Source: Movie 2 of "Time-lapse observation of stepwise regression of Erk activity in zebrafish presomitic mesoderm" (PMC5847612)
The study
The authors express a FRET-based Erk biosensor in living zebrafish embryos to follow Erk activity, downstream of FGF signalling, in the presomitic mesoderm (PSM, the unsegmented tissue that forms somites).

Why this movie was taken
It is a test of the biosensor with a drug. An embryo injected with biosensor mRNA at the one-cell stage is mounted laterally in agarose at about the 8-somite stage and imaged by confocal microscopy at 28.5 °C. The MEK inhibitor PD184352 (3.0 µM) is added at time 0; MEK is the kinase that activates Erk. The sensor is nuclear. Colour shows the FRET/CFP ratio, a readout of Erk activity, on a heat map from red (high) to blue (low); brightness follows signal intensity. Single panel, 13 frames, 5 min apart, with printed clock from -15 to 45 min. The field includes somites and PSM, but no structures are labelled in the frames. No scale bar in the frames.

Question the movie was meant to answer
Does the FRET/CFP ratio change after the MEK inhibitor is added, and if so where and when?

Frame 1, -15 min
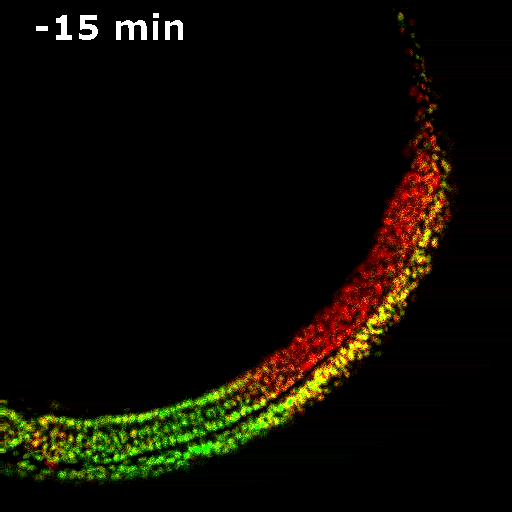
Before any drug, Erk signalling is strongly regionalised along this embryo's axis: the sensor's FRET/CFP ratio is high throughout the posterior paraxial mesoderm, most likely the PSM, and falls over a fairly short stretch to a low level in the tissue toward the head. That low tissue is mostly a continuous, unsegmented band, so it is most likely anterior PSM; only at the anterior edge of the field is a block taking a somite-like outline, with a few higher-ratio nuclei inside. In other work, FGF made in the tailbud drives Ras, Raf, MEK and then Erk, holding PSM cells immature. As cells are left farther from the tailbud, Erk activity drops and they enter the programme that leads to a somite boundary.

A thinner strip runs along the dorsal side, separated by a dark gap, and is probably neural tissue. It has an intermediate ratio beside the PSM and a lower one anteriorly. Other work also finds Erk active in the caudal neural tube, with an anterior limit close to that of the PSM (PMC6337290). The PSM reads almost uniformly at the top of the scale, so the scale could hide a gradient within it. Its nuclei are dimmer than those of the strip, but brightness reports signal intensity, not Erk activity.

Erk phosphorylates the sensor and phosphatases reverse this, so the ratio reflects a balance. Blocking MEK should let phosphatases win. If the high PSM ratio depends on MEK, it should fall there most, while the anterior tissue has little room to drop.

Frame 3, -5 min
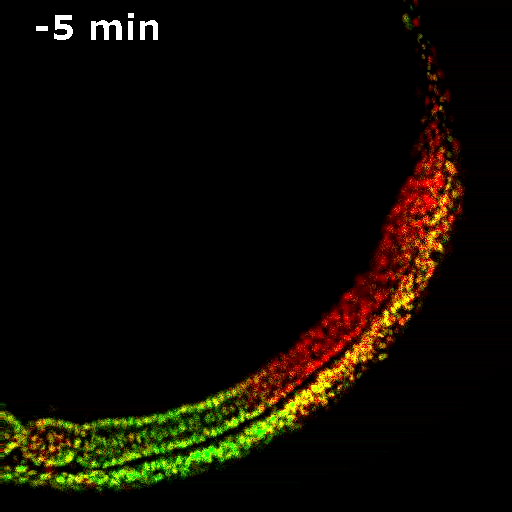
As a baseline, Erk activity stays high in the posterior PSM and low ahead of it, but the sensor ratio is creeping upward almost everywhere before the drug. The share of the probable neural strip beside the PSM that reads near the top of the scale roughly doubles, from about 13 to 29%. The transition zone at the PSM's anterior limit, the dorsal tailbud and the core of the anterior block all rise too, and the low anterior PSM edges up. A change shared by such different tissues is more likely sensor or optical drift than a new FGF signal, although a real rise is not excluded. Either way it runs upward, so it cannot explain a later drop below these values.

Meanwhile, segmentation continues. At the anterior end a block of mesoderm, only vaguely outlined at first, rounds up and shows a clearer cleft on its posterior side, so it is probably a somite completing its boundary. In other work this reflects cells epithelialising and losing adhesion across the new furrow.

The Erk-active domain ends about three to four block lengths behind that cleft, so Erk appears to switch off several somite lengths before a boundary forms. Cells in the new block's core now read intermediate to high. In other zebrafish embryos Erk is transiently reactivated as a somite forms (PMC6337290), which could add to the general drift here.

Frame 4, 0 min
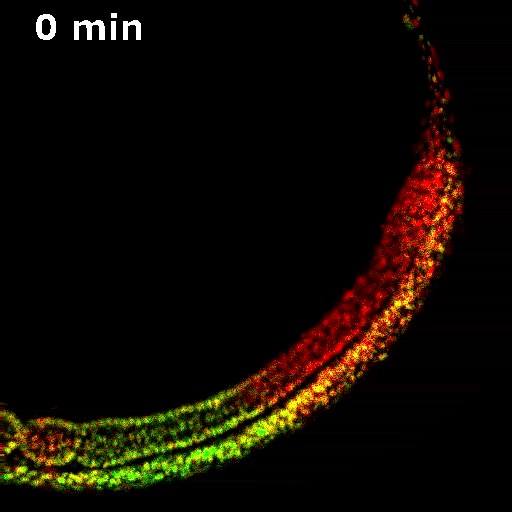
At the moment the inhibitor is added, Erk activity in the posterior PSM is still high and its anterior limit has moved only slightly toward the head, so this frame is effectively the last baseline point. A delay is expected: PD184352 must diffuse through agarose and tissue and bind MEK. Phosphatases must then inactivate the Erk that is already active and strip phosphate from the sensor.

The upward creep continues and is again embryo-wide. Nearly half of the probable neural strip beside the PSM now reads near the top of the scale, up from under a third five minutes earlier. The dorsal tailbud, the transition zone and even the low anterior PSM rise as well. This is opposite to what MEK inhibition should do, and its spread across tissues suggests sensor or optical drift. It means that an early fall must take tissues below the values of the first frame, not just below this one, before it counts as a response.

The young somite keeps its rounded outline and posterior cleft, while its core shifts further toward high ratios: about three quarters of it now reads intermediate to high, against half at the previous time point. Reactivation of Erk in the maturing somite may contribute on top of the drift.

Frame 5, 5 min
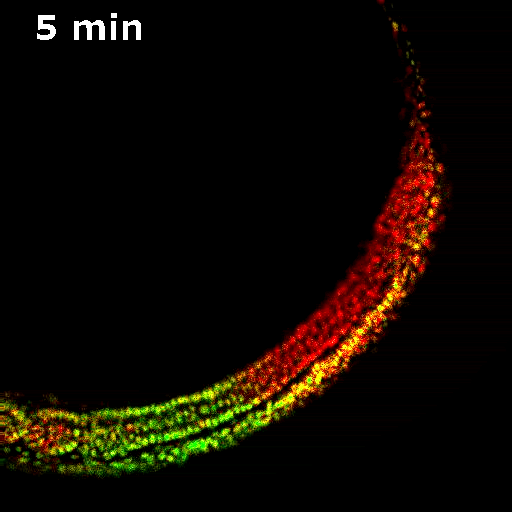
Five minutes into MEK inhibitor treatment, Erk activity has not measurably fallen in any of the tissues that hold it. Posterior PSM cells still read at the top of the ratio scale, and the border with low-Erk anterior PSM lies about as far from the young somite as before. Active Erk and phosphorylated sensor probably persist while the drug penetrates, although a saturated scale could hide an early partial drop in the PSM.

The neural strip has stopped its upward creep: nearly half of it beside the posterior PSM still reads near the top, the dorsal tailbud is if anything higher, and the somite core stays largely high. Only the low anterior part of the strip reads slightly lower, and there the strip also looks thinner. The whole embryo has shifted and a different set of nuclei is in view, so the optical section has changed, perhaps when the drug was added. That small dip is therefore no sign of a drug effect.

The same change could explain why the young somite's posterior cleft is less clear, with scattered intermediate nuclei just behind it. I would not infer that the boundary is dissolving.

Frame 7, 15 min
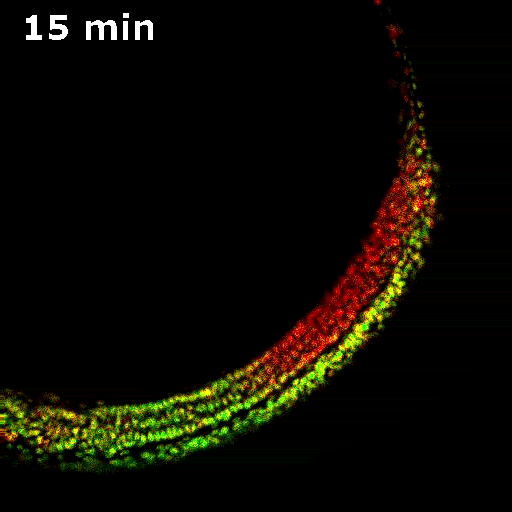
MEK inhibition is now visibly lowering Erk activity, starting outside the core of the posterior PSM. The probable neural strip falls stepwise at 10 and 15 min: beside the PSM the share reading near the top of the scale drops from nearly half to about 14% and then 3%. At 10 min this only cancels the pre-drug rise and brings the strip back to its first-frame level. By 15 min it is clearly below every baseline frame, so a response is secure by then. Phosphatases are probably now outpacing the remaining MEK activity.

Ratios follow the same course in the dorsal tailbud, in the young somite's core, which loses most of its high-ratio cells, and at the anterior limit of the Erk-active PSM. There the high share halves, from about 72 to 37%, and the border retreats toward the tail. The anterior margin of the PSM is thus responding together with the neural strip.

Most of the posterior PSM still reads high, with only scattered lower signal, mainly along its dorsal edge. Stronger FGF input may sustain Erk there longer, drug access may differ, or a saturated scale may hide a decline. The optical section has stayed nearly constant since 5 min, and the low anterior PSM does not drop, which argues against a focus shift or a uniform downward drift.

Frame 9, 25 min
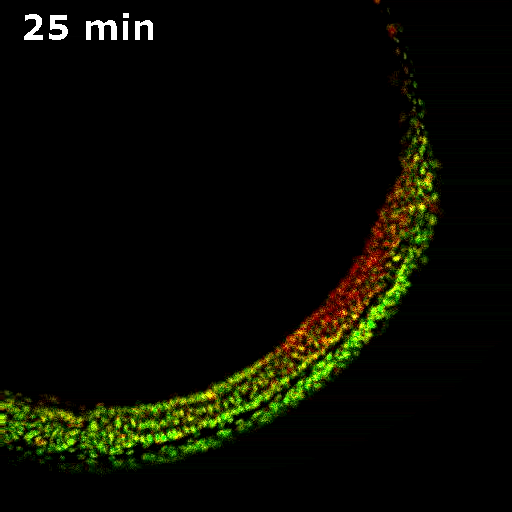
The loss of Erk activity now spreads from the edges of the domain through the PSM itself, so its high state does depend on continuing MEK input. By 20 min the dorsal half of the PSM has lost about a third of its top-of-scale signal and the tailbud end about half. By 25 min only about a quarter of each still reads high, leaving a shrinking high-ratio core beside the yolk. The domain's anterior limit, already retreating at 15 min, moves farther tailward without matching tissue movement, so cells are probably switching off in place as phosphatases strip phosphate from Erk and the sensor.

The lag of this core behind the neural strip fits PSM cells starting from a higher level, perhaps hidden at first by a saturated scale. Slower drug access on the yolk side could explain the persistent core, though yolk background may bias ratios in those dim nuclei.

The neural strip falls further and the young somite loses most remaining high-ratio cells, whereas anterior PSM, already low, barely changes. That contrast argues against a uniform sensor artefact.

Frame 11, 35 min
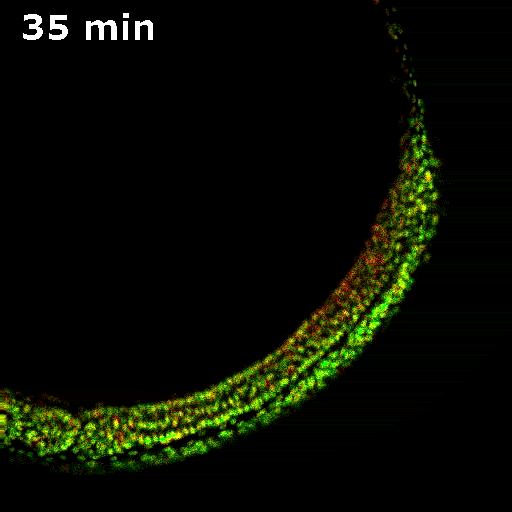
Erk activity is now collapsing even in the last high core of the posterior PSM, so the holdout seen at 25 min was a delay and not resistance to MEK inhibition. By 30 min the nuclei of this core shift from mostly high to mixed high and intermediate. By 35 min only patches of high-ratio nuclei remain along the yolk side, among intermediate and low neighbours. The Erk border no longer stands out: the domain has faded throughout, not just shrunk from its anterior end, as expected if phosphatases are clearing active Erk in every cell.

The neural strip, which responded first, stays low with no clear further fall, and anterior PSM shows only scattered higher nuclei. These tissues are probably near the sensor's floor, although noise limits how finely that can be judged.

The young somite keeps its rounded outline, and its posterior cleft is distinct again. The cleft had blurred just when the optical section changed, but the section has held nearly constant since, so the furrow has probably also deepened. An established boundary evidently survives this loss of Erk activity, at least over this short time.

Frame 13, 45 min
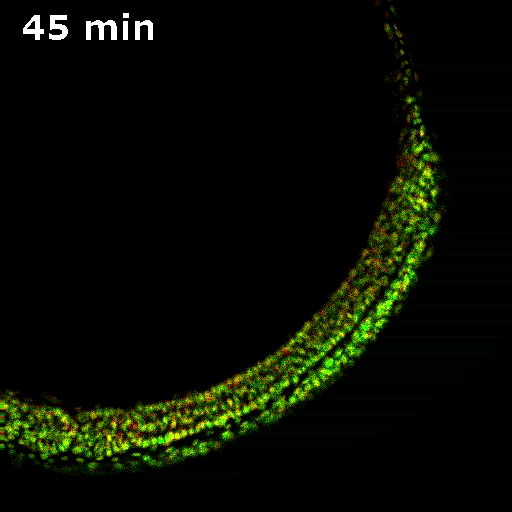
Erk activity has now lost its regional pattern along the mesoderm: the posterior PSM, the last tissue to respond, has given up most of its signal, presumably because phosphatases go on working without MEK input. The high-ratio patches beside the yolk break up mainly by 40 min. By 45 min only scattered, dim higher nuclei remain among intermediate and low ones, so the PSM closely resembles the anterior PSM, with the neural strip slightly lower still. Those two tissues barely change, which suggests the sensor is nearing its floor. The leftover higher nuclei could hold residual active Erk, or reflect noise and yolk background.

The sensor's high PSM ratio therefore depends on MEK. The fall begins between 5 and 15 min in neural tissue, the dorsal tailbud, the somite core and the anterior margin of the Erk-active PSM. It moves through the rest of the PSM by 20 to 25 min and is nearly complete by 45 min. Without a vehicle control or washout, the movie alone cannot fully exclude sensor drift, but drift before the drug ran upward.

The young somite keeps its boundary, but no second cleft is clear behind it, and the next block shows only a few scattered higher nuclei. At 28.5 °C zebrafish usually form a somite about every 30 min (PMC6337290), so segmentation may be delayed, or the cleft may lie outside this optical section.

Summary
FGF from the tailbud is known to drive Ras, Raf, MEK and Erk, while phosphatases reverse Erk and sensor phosphorylation, so the ratio reports a balance. Before the drug (-15 to 0 min), Erk activity was high throughout the posterior PSM and dropped over a short stretch to low anterior PSM. The probable neural strip was intermediate beside the PSM. Ratios crept upward in nearly every tissue, so this drift was not specific to one of them. A young somite at the anterior edge rounded up with a posterior cleft, and its core rose from mostly low to largely high.

After MEK inhibitor, no Erk-active tissue had fallen at 5 min. The neural strip, dorsal tailbud, somite core and anterior margin of the Erk-active PSM fell at 10 to 15 min, to pre-drug levels first and then below. The rest of the PSM followed by 20 to 25 min, dorsal side and tailbud first, leaving a high core beside the yolk. That core became patchy by 35 min and was mostly gone by 45 min. The somite kept its boundary.

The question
Yes, the ratio falls after MEK inhibition, and the movie shows this clearly. The largest change is in the posterior PSM: nearly uniformly high at 0 min, still mostly high at 15, clearly declining at 25 and mostly low to intermediate at 45. The neural strip, somite core and the PSM's anterior margin are below all baseline frames by 15 min. Anterior PSM, already low, does not fall and ends slightly higher than at the start, which argues against a global downward drift.

The cause is answered only partly within this movie: it is one embryo without vehicle control or washout, and the optical section shifted around drug addition. The paper's other movies help. In its untreated control the posterior high domain persists for over two hours, and blocking the FGF receptor (SU5402) gives a similar loss. Scale saturation may still hide the true start in the PSM.

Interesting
1. The neural strip and the PSM's anterior margin respond about 10 min before the PSM core, which clears last beside the yolk. The yolk side also lags in the SU5402 embryo. This could reflect stronger FGF input, slower phosphatases, drug access or saturation. The order is fairly certain, the cause is not. Quantify unsaturated ratios per nucleus and compare several doses and mounting orientations.

2. The young somite's core gains high-ratio nuclei and then loses them with the drug, while its boundary persists. Erk is normally switched on transiently in forming somites and fades as they mature (PMC6337290), so part of the loss could be the normal programme. Its timing, in step with the other tissues, favours the drug, as does the absence of a high core in the next block, which control embryos show. Confidence is moderate, because of drift and the section change. Test with phospho-Erk staining, 3D imaging and a phosphorylation-site mutant sensor.

3. No second cleft is clear by 45 min, although about one somite is expected every 30 min. Segmentation may be slowed, but other work finds that about three predetermined somites still segment normally under FGF receptor inhibition (PMC6063364), and the SU5402 embryo shows a second block with a cleft. Mounting, temperature or focus could therefore explain this. Confidence is low. Compare vehicle-treated siblings with a membrane marker for several hours.

